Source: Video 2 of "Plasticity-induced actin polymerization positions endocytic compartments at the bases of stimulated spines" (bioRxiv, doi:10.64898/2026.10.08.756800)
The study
The authors use live imaging and single-particle tracking in cultured rat hippocampal neurons to follow endosomes and lysosomes in dendrites, and examine how they behave when a plasticity-inducing stimulus is given to a single dendritic spine.

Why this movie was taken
It is the Rab4 example in a set covering four compartment markers. Bright spots are Rab4-mEmerald, a marker of early/sorting endosomes. Left panel (Pre): the dendrite before stimulation; right panel (Post): the same dendrite after it. Stimulation was a 405 nm laser fired about 1 µm from one spine head at 0.5 Hz for 2 min to uncage MNI-glutamate; the stimulation itself is not shown. The blue mark is the uncaging site. tdTomato was the cytosolic marker for the dendritic shaft and spines; the white outline presumably comes from it, but this is not stated. Imaging was by spinning disk confocal or widefield, about 20 frames per second. Each panel has its own clock, running from 0 to about 20 s. Scale bar 5 µm.

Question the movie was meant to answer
Do the movement and location of Rab4 endosomes in the dendrite differ before and after stimulation of one spine, and if so, where?

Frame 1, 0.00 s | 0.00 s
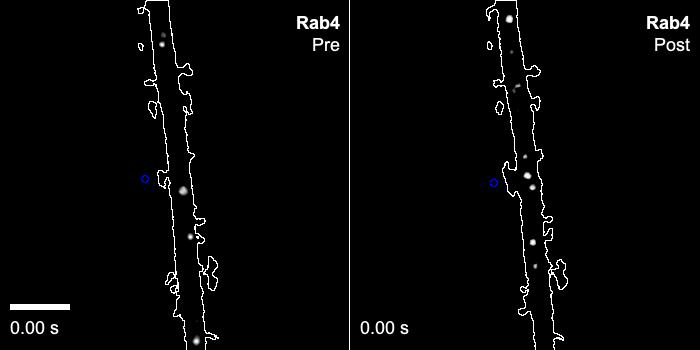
A dendrite receives excitatory input on spines, and the receptors in those spines are continually internalised and sorted in endosomes. Rab4 is a small GTPase on early/sorting endosomes, where it promotes fast recycling of cargo to the plasma membrane. In other work, such endosomes are carried along dendritic microtubules by kinesins and dynein in both directions, with pauses, and recycling supplies receptors and membrane to spines during potentiation. The experiment asks whether glutamate uncaged beside one spine, which should open NMDA receptors and raise calcium there, makes Rab4 endosomes stop, gather or move differently nearby.

Before stimulation, the dendrite holds about five Rab4 endosomes, all in the shaft, widely spaced, with one large one roughly 1–2 µm from the base of the target spine. Afterwards it holds about nine, including three clustered in the shaft beside that spine; none clearly occupies a spine head. The target spine's outline is also broader, which fits the enlargement known from structural plasticity, though a thresholded outline could exaggerate it. The local cluster may reflect recruitment or capture, but endosomes pass through constantly, so a single instant could be chance. Whether these endosomes are parked or in transit must come from the following frames.

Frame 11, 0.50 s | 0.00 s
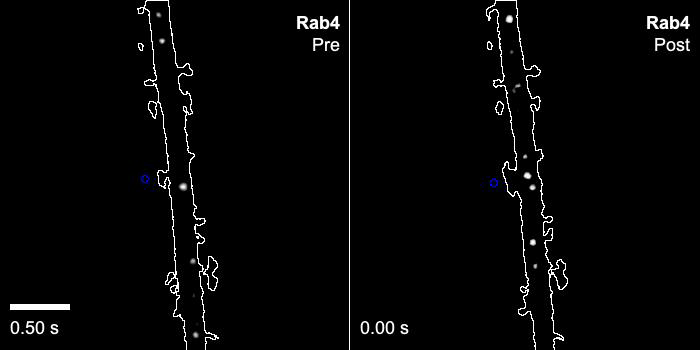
Before stimulation, Rab4 endosomes travel both ways along the shaft, and neighbours move very differently. The one that lay just past the target spine runs about 2 µm farther away in half a second, and the fainter of the upper pair runs about 1.7 µm in the opposite direction. A dim endosome in the lower shaft also moves about 2 µm toward the target spine, against the first. Such straight runs at roughly 3–4 µm/s, fast for dendritic transport, indicate motors on microtubules; known mixed microtubule polarity in dendrites means direction alone cannot tell kinesin from dynein.

The large endosome beside the target spine creeps only about 0.3 µm, as does the brighter upper one. The large one's creep is small but steady and all in one direction, so slow directed transport, perhaps with opposing motors or local drag, fits better than a tether. An endosome can thus move slowly past this spine without stimulation. The Post recording has not started (its clock still reads 0.00 s), so its cluster's stillness says nothing about capture.

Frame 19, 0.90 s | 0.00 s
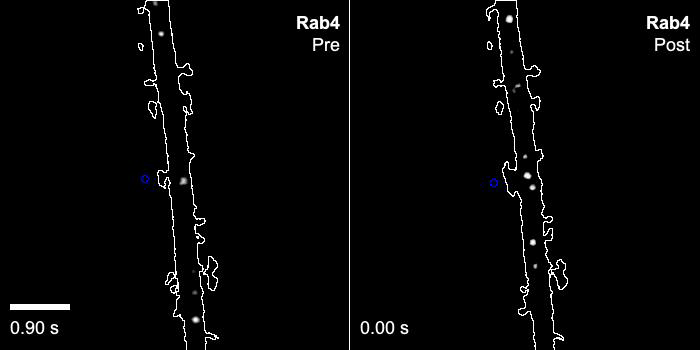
Before stimulation, two Rab4 endosomes in the lower shaft approach from opposite directions and pass each other. The brighter one, moving away from the target spine, and the dim one, moving toward it, merge into a single elongated signal at 0.70 s, then separate, each keeping its heading; the brighter one dims but stays the brighter. They therefore probably ride different microtubules without fusing, though brief contact cannot be excluded at this resolution. They cover about 2.6 and 2 µm in 0.4 s, roughly 5–6.5 µm/s, unusually fast for motor-driven transport in dendrites. Below them, another bright endosome travels about 1.2 µm toward the target spine, and at about 0.70 s it runs over a faint carrier that had been sitting almost still in its path.

The large endosome beside that spine advances steadily by about 0.5 µm along the shaft, and the brighter upper one drifts similarly. Even unstimulated, the site slows this endosome's passage at most, without capturing it. The Post clock remains at zero, so it offers no comparison yet.

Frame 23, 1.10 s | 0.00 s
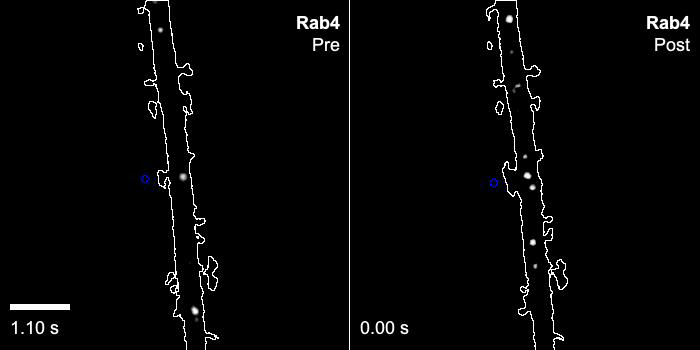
Before stimulation, a second pair of Rab4 endosomes meets in the lower shaft: the bright one heading toward the target spine advances about 0.7 µm, while the dimmer one that crossed earlier runs down into it at about 6 µm/s or more. By 1.10 s they overlap as one elongated bright signal. The faint spot just on its far side is probably the nearly stationary carrier that the bright endosome ran over at about 0.70 s, since it lies within about 0.5 µm of that carrier's earlier place. It therefore need not be the dimmer endosome already through, nor a fragment of either. Whether the two moving endosomes pass or stay in contact is still open. The faint endosome nearer the spine moves about 0.7 µm toward it while nearly vanishing, probably by leaving focus.

The large endosome beside the spine keeps moving, about 0.3–0.4 µm or nearly 2 µm/s, and its lobed signal becomes round. That strengthens the case for slow motor-driven transit past an unstimulated spine rather than tethering there. The Post clock is still at zero.

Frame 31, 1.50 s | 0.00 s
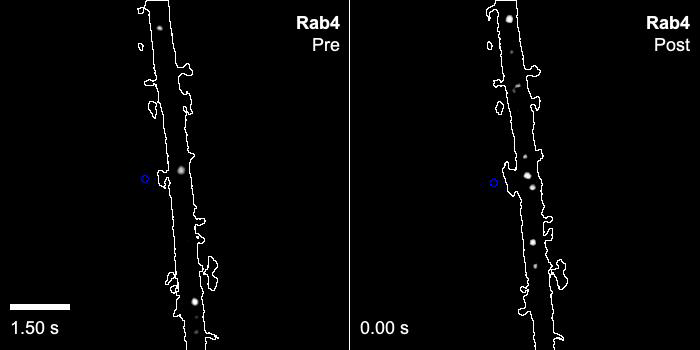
Before stimulation, the Rab4 endosomes in the lower shaft come apart again, which favours a pass over lasting fusion. By 1.20 s the bright one is round and a dim, broad signal lies on its far side. By 1.40 s there are two faint spots there, one about where the earlier faint spot lay and one roughly 1 µm farther on. The dim endosome probably slipped past the bright one, overlapped a nearly stationary faint carrier, then ran on; splitting, or a new arrival, remains possible. The bright one continues about 0.8 µm toward the target spine, near 2 µm/s.

The faint endosome ahead of it runs another 1.3 µm or so toward the spine by 1.40 s, then almost disappears, probably leaving focus. The large endosome keeps its heading for about 0.6 µm, near 1.5 µm/s, and is now sliding past the unstimulated spine without stopping, as expected for transit. The Post clock remains at zero.

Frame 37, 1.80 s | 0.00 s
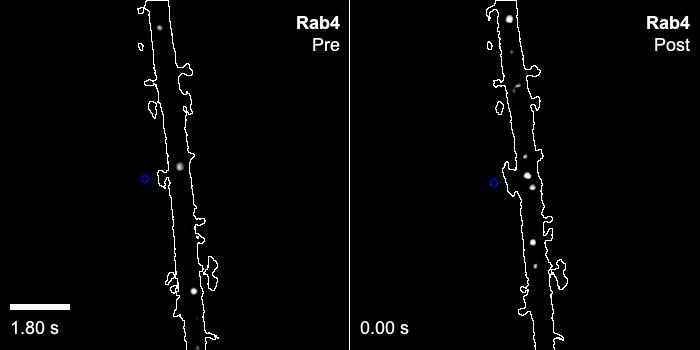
Before stimulation, the large Rab4 endosome slows nearly to a halt just past the target spine. It advances about 0.25 µm in the first 0.1 s, then under 0.1 µm over the next 0.2 s, while its outline shifts between round and lobed. "Without stopping" in my last note was therefore premature. A brief pause, opposing motors or an obstacle could each explain this, and none needs a signal from the spine, so pausing here after stimulation would not by itself show capture.

The bright endosome in the lower shaft keeps running toward the spine, about 0.9 µm at roughly 3 µm/s, perhaps speeding up slightly. Behind it, one faint spot stays put while the other runs steadily away, about 1.4 µm at 4–5 µm/s, to the edge of view. This strengthens the reading that the dim endosome passed a nearly stationary carrier and continued. The uppermost endosome barely moves. The Post clock remains at zero.

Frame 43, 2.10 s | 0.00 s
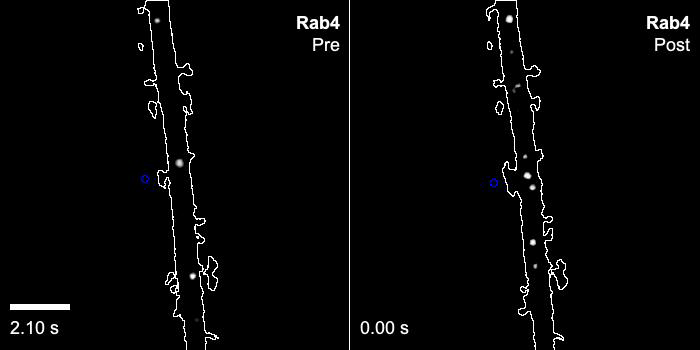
Before stimulation, the large Rab4 endosome leaves its near-halt and creeps on past the target spine, covering about 0.25 µm in small, even steps (just under 1 µm/s). The slowdown was therefore a brief pause, not capture, and fits changing motor engagement or local drag.

The uppermost endosome, which had barely moved, now travels about 0.7 µm in the same direction, away from the target spine, at over 2 µm/s. The bright endosome in the lower shaft still heads toward the spine and speeds up, from about 2.5 to 5 µm/s, covering 1.2 µm in all. The faint spot behind it stays put, so their shared direction is not drift of the dendrite; more probably each carrier's motors engage and release independently. The other faint carrier has disappeared at the edge of view, as its earlier run predicted. The Post clock is still at zero.

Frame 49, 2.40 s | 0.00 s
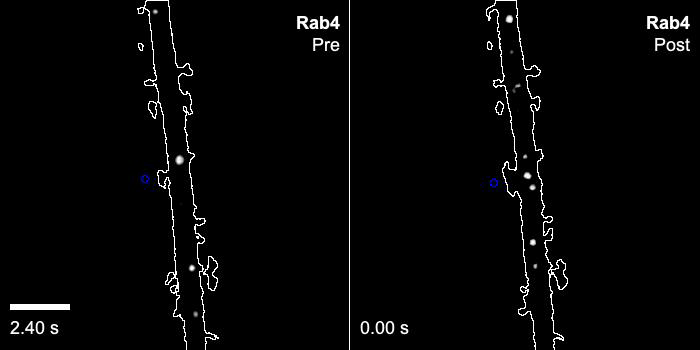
Before stimulation, Rab4 carriers in this stretch of shaft keep switching between running, slowing and resting, each on its own schedule. The bright endosome in the lower shaft brakes: it covers about 0.35 µm toward the target spine in the first 0.1 s, then only about the same again over the next 0.2 s, roughly 3.5 falling to 2 µm/s. Its 5 µm/s run was therefore a brief burst, perhaps reflecting changing motor engagement or resistance in the shaft.

The faint carrier behind it stays put for 0.1 s, then appears about 0.5 µm closer to the spine and clearly brighter. It has probably resumed transport and risen into focus, although a different carrier arriving from beyond the view could look the same. The uppermost endosome runs on at about 2.4 µm/s. The large one creeps another 0.3 µm beyond the target spine, supporting slow transit rather than retention. The Post clock is still at zero.

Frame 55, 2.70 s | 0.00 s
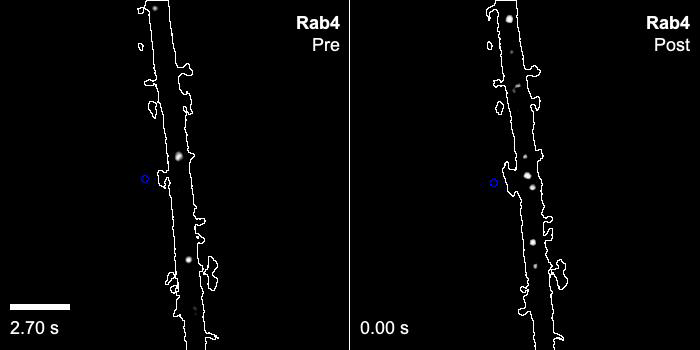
Before stimulation, the brightening of the faint Rab4 carrier in the lower shaft proves brief. It moves another 0.2 µm or so toward the target spine, then by 2.60 s is replaced by two very dim spots about 0.4 µm apart, which hold their places for the next 0.1 s. The simplest reading is that it has stalled and dropped out of focus, leaving parts of one lobed or tubular endosome visible. Sorting endosomes are known to tubulate and divide, but the sharp dimming makes fission hard to claim, and two overlapping carriers could look similar.

The bright endosome ahead stops slowing and runs steadily at 2–3 µm/s, adding about 0.7 µm toward the spine, so its braking did not lead to a pause. The large one advances about 0.3 µm in shrinking steps, nearly halting again while its signal stretches and becomes lobed; it is now beyond the spine, so such slowing is not specific to that site. The uppermost endosome also slows, to about 1 µm/s. The Post clock is still at zero.

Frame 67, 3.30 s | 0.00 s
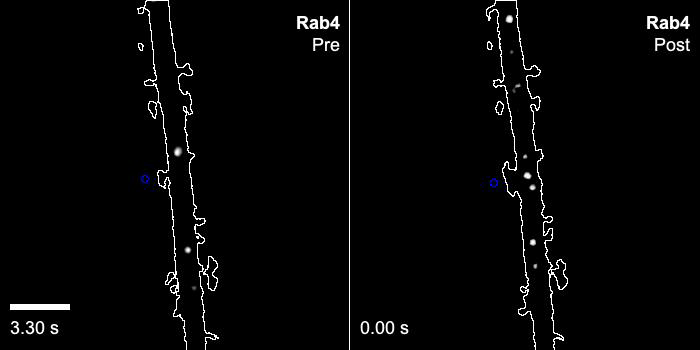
Before stimulation, a faint Rab4 carrier runs past the target spine without being held there. This is most likely the one that ran up the lower shaft and almost disappeared at 1.40 s: barely visible glimpses lie along its path, and it shows level with the spine at 2.90 s, an average of nearly 4 µm/s. By 3.10 s it closes on the large endosome and is then no longer seen separately. The large endosome, at rest until about 3.00 s, becomes dim and lobed as the small one arrives, then compact and bright as it advances roughly 0.35 µm beyond the spine. Contact or docking could explain this, but so could turning or a focus change in the large endosome, with the faint one simply lost behind it.

In the lower shaft, the other faint carrier turns out to have stalled only briefly. It runs about 1.8 µm toward the spine in 0.6 s, averaging 3 µm/s, so the earlier pair of spots is weak evidence for fission. The bright endosome ahead slows from nearly 2 to about 1 µm/s, letting the faint one gain about 1 µm; independent motor engagement still fits best. The uppermost endosome drifts out of view by about 3.20 s. The Post clock is still at zero.

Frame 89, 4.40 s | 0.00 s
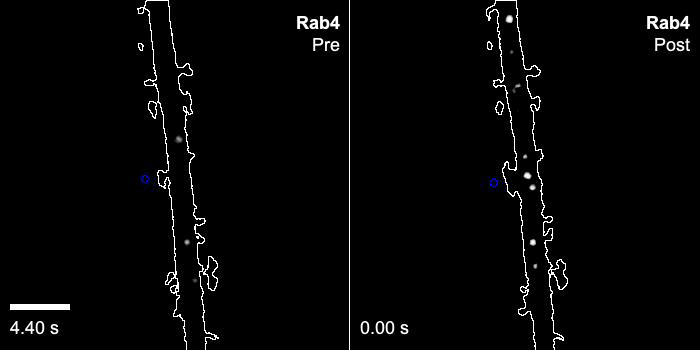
Before stimulation, the two Rab4 endosomes in the lower shaft shift roughly in step. Both advance about 0.3 µm toward the target spine by 3.50 s, slip back about 0.2 µm by 3.80–3.90 s, then gain roughly 0.55 µm by 4.40 s, staying 3.1–3.3 µm apart. Independent motors could produce this over so few steps, but both may instead be nearly paused and carried by a local movement of shared microtubules or shaft. Drift of the whole sample is unlikely, because the large endosome farther along keeps advancing while these two slip back.

The large endosome gains about 0.5 µm by 3.50 s, then only 0.5 µm more over 0.9 s, ending over 3 µm beyond the target spine. It and the brighter lower endosome both dim, which suggests a focus change rather than Rab4 leaving their membranes. The Post clock is still at zero.

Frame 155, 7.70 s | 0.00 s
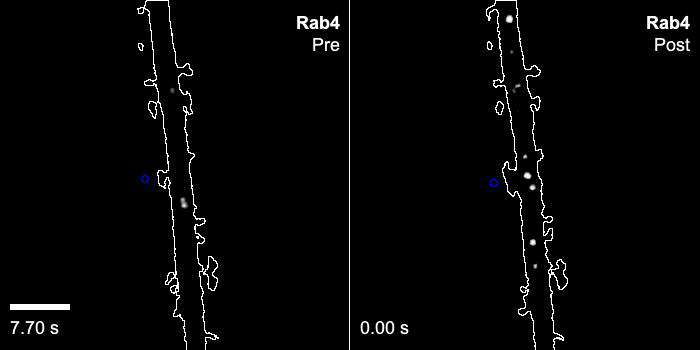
Before stimulation, two Rab4 endosomes meet in the lower shaft and, unlike the pairs that crossed there earlier, stay together. Their in-step shifting ends as the brighter runs about 2 µm toward the target spine by 5.00 s, then nearly halts. The fainter one covers about 1.7 µm over the next second, then the last 2.5 µm or so by 6.60 s, above 4 µm/s, where a single brighter spot remains. By about 7.00 s that spot is two-lobed, and the doublet, about 0.4 µm between lobes, moves on together, ending roughly 2 µm short of the spine. Docking or a jam behind a stalled carrier is most likely. Early endosomes are known to fuse with each other, but two persistent lobes give no evidence of full fusion. Small Rab4 clusters near this spine therefore need no stimulation.

The large endosome slows almost to rest by 6.60 s, then speeds up to about 2.5–3 µm/s away from the spine, dimming, probably as it leaves focus. The Post clock is still at zero.

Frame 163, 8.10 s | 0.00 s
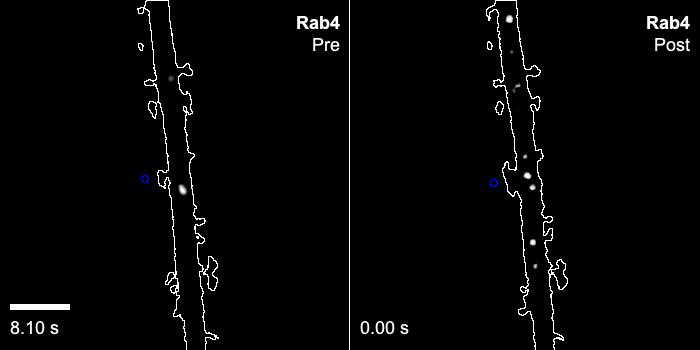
Before stimulation, the joined Rab4 endosomes accelerate together toward the target spine. They cover about 1.1 µm in 0.4 s, from roughly 2 to 4 µm/s, and end less than 1 µm short of the spine's base. Two carriers merely jammed behind an obstacle should separate once it clears, so docking, with at least one set of motors pulling both, now fits better than the jam I suggested. Independent motors on neighbouring microtubules could still match over so short a run.

At 7.80 s the doublet has one dim leading lobe; by 8.00 s it is a bright, slightly bent body, and by 8.10 s a single oval. Fusion would look like this, but so would lobes turning into line. The marked brightening in 0.2 s is more likely a rise into focus than new Rab4.

The large endosome, now dim, hardly moves until 7.80 s, then runs about 1 µm farther away at 3 µm/s or more. The Post clock is still at zero.

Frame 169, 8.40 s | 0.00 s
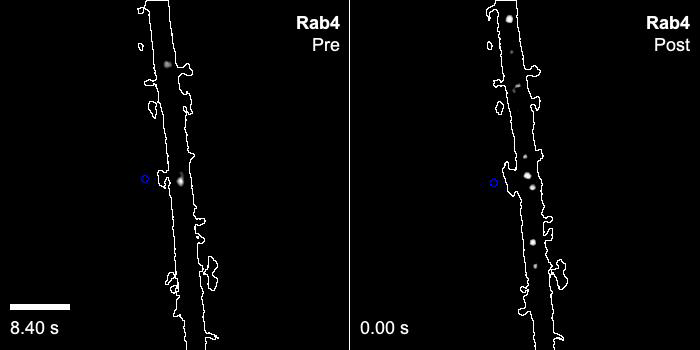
Before stimulation, the joined Rab4 endosomes slow as they draw level with the target spine, and they begin to stretch apart. The bright body covers about 0.7 µm in 0.3 s, at roughly 2.5 µm/s and then under 2 µm/s by the end. Its dim front gains about 1 µm, so the single oval of 8.10 s becomes lobed, then a teardrop, and by 8.40 s a bright body with a thin extension reaching about 0.6 µm ahead of it. This weakens the case for full fusion. Either the dimmer partner is pulling ahead, or motors are drawing a tubule from a shared membrane, as known for sorting endosomes; rotation of an uneven body could also contribute. The extension runs along the shaft, not into the spine, so nothing here shows delivery to it.

The large endosome, farther along, runs another 1.2 µm away at about 4 µm/s and brightens slightly, supporting focus rather than Rab4 loss as the cause of its dimming. The Post clock is still at zero.

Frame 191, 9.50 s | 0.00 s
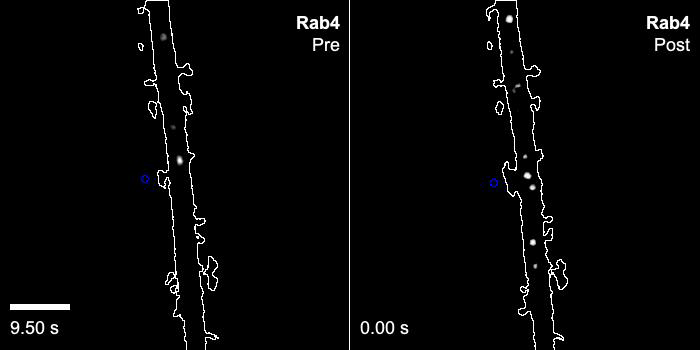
Before stimulation, the joined Rab4 endosomes are pulled apart as they pass the target spine, and both continue along the shaft. The bright body stalls until 8.60 s while its extension persists. By 9.00 s the pair has stretched into a dim, beaded strand about 1.6 µm long, and by 9.50 s it is two separate spots nearly 3 µm apart. The smaller, dimmer one ran ahead at roughly 5 µm/s, the brighter at below 2 µm/s.

Unequal motor pull probably drew out the strand. It could be a tubule that broke off as a recycling carrier, or the earlier dim partner undocking; the dim partner's small size on joining and leaving favours undocking, and argues against lasting fusion. The bright body's return to compact brightness fits retraction, though refocusing could contribute. Nothing enters the spine, so separation beside it needs no stimulus.

The large endosome nearly pauses around 9.00 s, then moves another 1 µm away. The Post clock is still at zero.

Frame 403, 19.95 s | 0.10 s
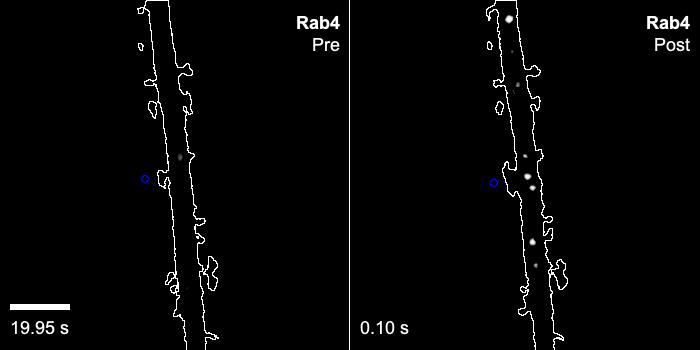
Before stimulation, one Rab4 endosome settles near the target spine while most other traffic clears. After the split, the brighter body stays in the shaft, under 2 µm past the spine, and ends within about 0.3 µm of its place 10 s earlier. It is not rigidly fixed: between about 10.40 and 11.20 s it slips some 0.6 µm back toward the spine, stretched and dim, then recovers, and late in the recording it often resolves into two lobes. My view that this site at most slows carriers needs correcting: an endosome can linger here unstimulated, perhaps on a loose tether or with balanced motors. Its dimming could reflect focus, bleaching or lost Rab4.

The smaller partner runs on at about 3 µm/s, reaching the far edge of view at 13.00 s, behind the large endosome. A fresh carrier enters the lower shaft at about 15.00 s, runs toward the spine at first at 2–3 µm/s, then dims, slows and stops about 9 µm short of it by 18.40 s. Pre thus falls from about five visible endosomes to one clear one and one very faint, so instantaneous counts compare poorly.

The Post clock now runs. In 0.1 s the three endosomes beside the spine move under about 0.1 µm, so none is in a fast run, but capture cannot yet be judged.

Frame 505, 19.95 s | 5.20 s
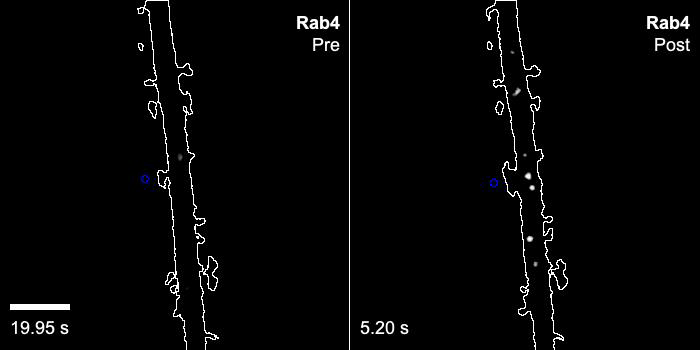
After stimulation, the three Rab4 endosomes beside the target spine are parked rather than passing through. Each stays within about 0.2 µm of its starting place for 5 s, long enough for most Pre carriers to have travelled micrometres, so the cluster is not just a chance snapshot of traffic. Tethering, for instance to actin, or balanced motors could hold them. None enters the spine, and their arrival was not recorded, so recruitment by glutamate remains a guess.

The stillness is not confined to the spine. About 5 µm away in the lower shaft, the bright endosome creeps only 0.3–0.4 µm toward the spine and its dim neighbour barely moves; on the other side, about 11 µm away in the upper shaft, a dim endosome also holds its place. Transport still works, however: the uppermost endosome leaves view by about 2.00 s, at over 1 µm/s. In the upper shaft, another moves about 0.5 µm toward the spine and overlaps a faint companion, giving a brighter, elongated signal that suggests contact or docking. Calcium-dependent motor arrest is known for mitochondria [PMC4211407], but one Pre endosome also parked here for 10 s unstimulated.

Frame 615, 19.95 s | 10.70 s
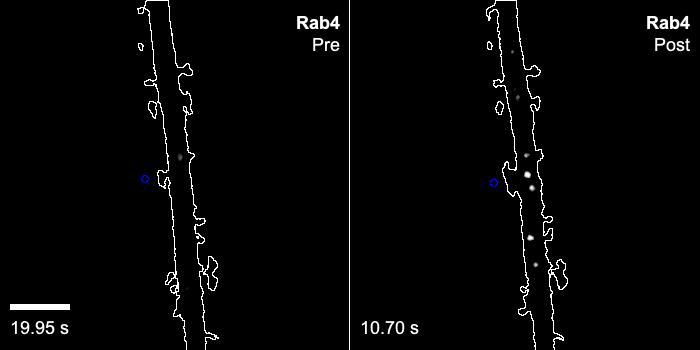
After stimulation, the three Rab4 endosomes beside the target spine remain parked, now for more than 10 s. Each keeps its place and spacing to within about 0.2 µm, and none enters the spine. A stable hold, such as tethering to actin or the microtubules, becomes more likely than a brief motor pause, though the one Pre endosome that settled here lingered about as long. The two endosomes roughly 5 and 7 µm away in the lower shaft are just as still, and so is the dim one about 11 µm away in the upper shaft, so the arrest is not confined to the spine. A spreading calcium signal could do this, but so could a quiet spell in this stretch.

In the upper shaft, the overlapping pair moves together a few tenths of a micrometre toward the spine, then comes apart at about 8.70 s. The brighter partner, now dimmer and smaller, stays in front, while a very faint spot separates about 0.9 µm behind it, near where the companion first lay. They may have docked and let go, or the brighter one may simply have slipped past a still companion; either way lasting fusion is unlikely.

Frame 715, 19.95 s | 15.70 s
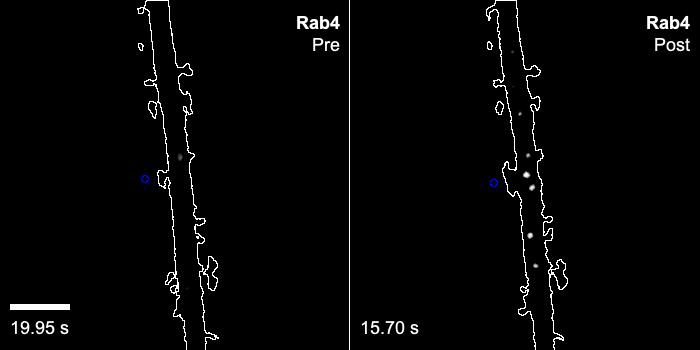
After stimulation, motor transport is still working in the upper shaft while the Rab4 endosomes beside the target spine stay parked. The dim endosome there stays almost still until about 13.50 s, then advances in steps: about 0.8 µm toward the spine by 14.40 s, a rest of nearly 1 s, and another 0.4 µm by 15.70 s. That is 0.8–1 µm/s while moving and about 1.2 µm in all. Since its neighbours do not move with it, sample drift cannot explain this; motors that engage and pause can. It remains over 3 µm from the cluster, so it has not been captured.

The three beside the spine have now held their spacing to within about 0.2 µm for over 15 s without entering it. That outlasts the 10 s Pre pause, which favours tethering; in other work, actin patches at spine bases stall dendritic lysosomes, with myosin V as a tether [PMC6669925]. One earlier lingerer still limits the comparison. In the lower shaft the two endosomes shift by 0.2 µm or less, and the dimmer one only flickers in place. The faint companion and the dim endosome farther up also stay put, so still endosomes lie on both sides of the spine, but not everything in the dendrite has stopped.

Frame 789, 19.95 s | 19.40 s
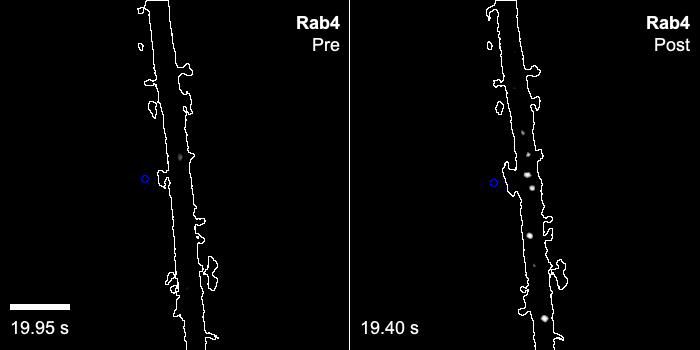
After stimulation, motors are still bringing Rab4 endosomes toward the target spine from both sides, while the cluster beside it mostly stays parked. A bright carrier enters the lower shaft by 18.20 s and runs about 2.2 µm toward the spine by 19.40 s, slowing slightly from 2 to about 1.6 µm/s. A general arrest of this side of the dendrite is therefore unlikely; the two still endosomes ahead of it are more probably held individually, or within a zone it has not reached.

The dim upper endosome advances about 1.6 µm, mostly before 18.20 s, then slows less than 2 µm from the cluster. Capture is possible, but brief slowing was common in Pre.

Within the cluster, the middle and brightest endosome shifts about 0.2–0.25 µm at around 17.30 s, along the shaft and slightly toward the spine's side, then drifts partly back by 19.20 s, while the other two hold still. A loose individual tether, or motors tugging briefly, fits this better than a rigid anchor. None of the three has entered the spine in over 19 s. The farther lower endosome repeatedly dims and partly recovers in place, so focus change explains it better than steady Rab4 loss.

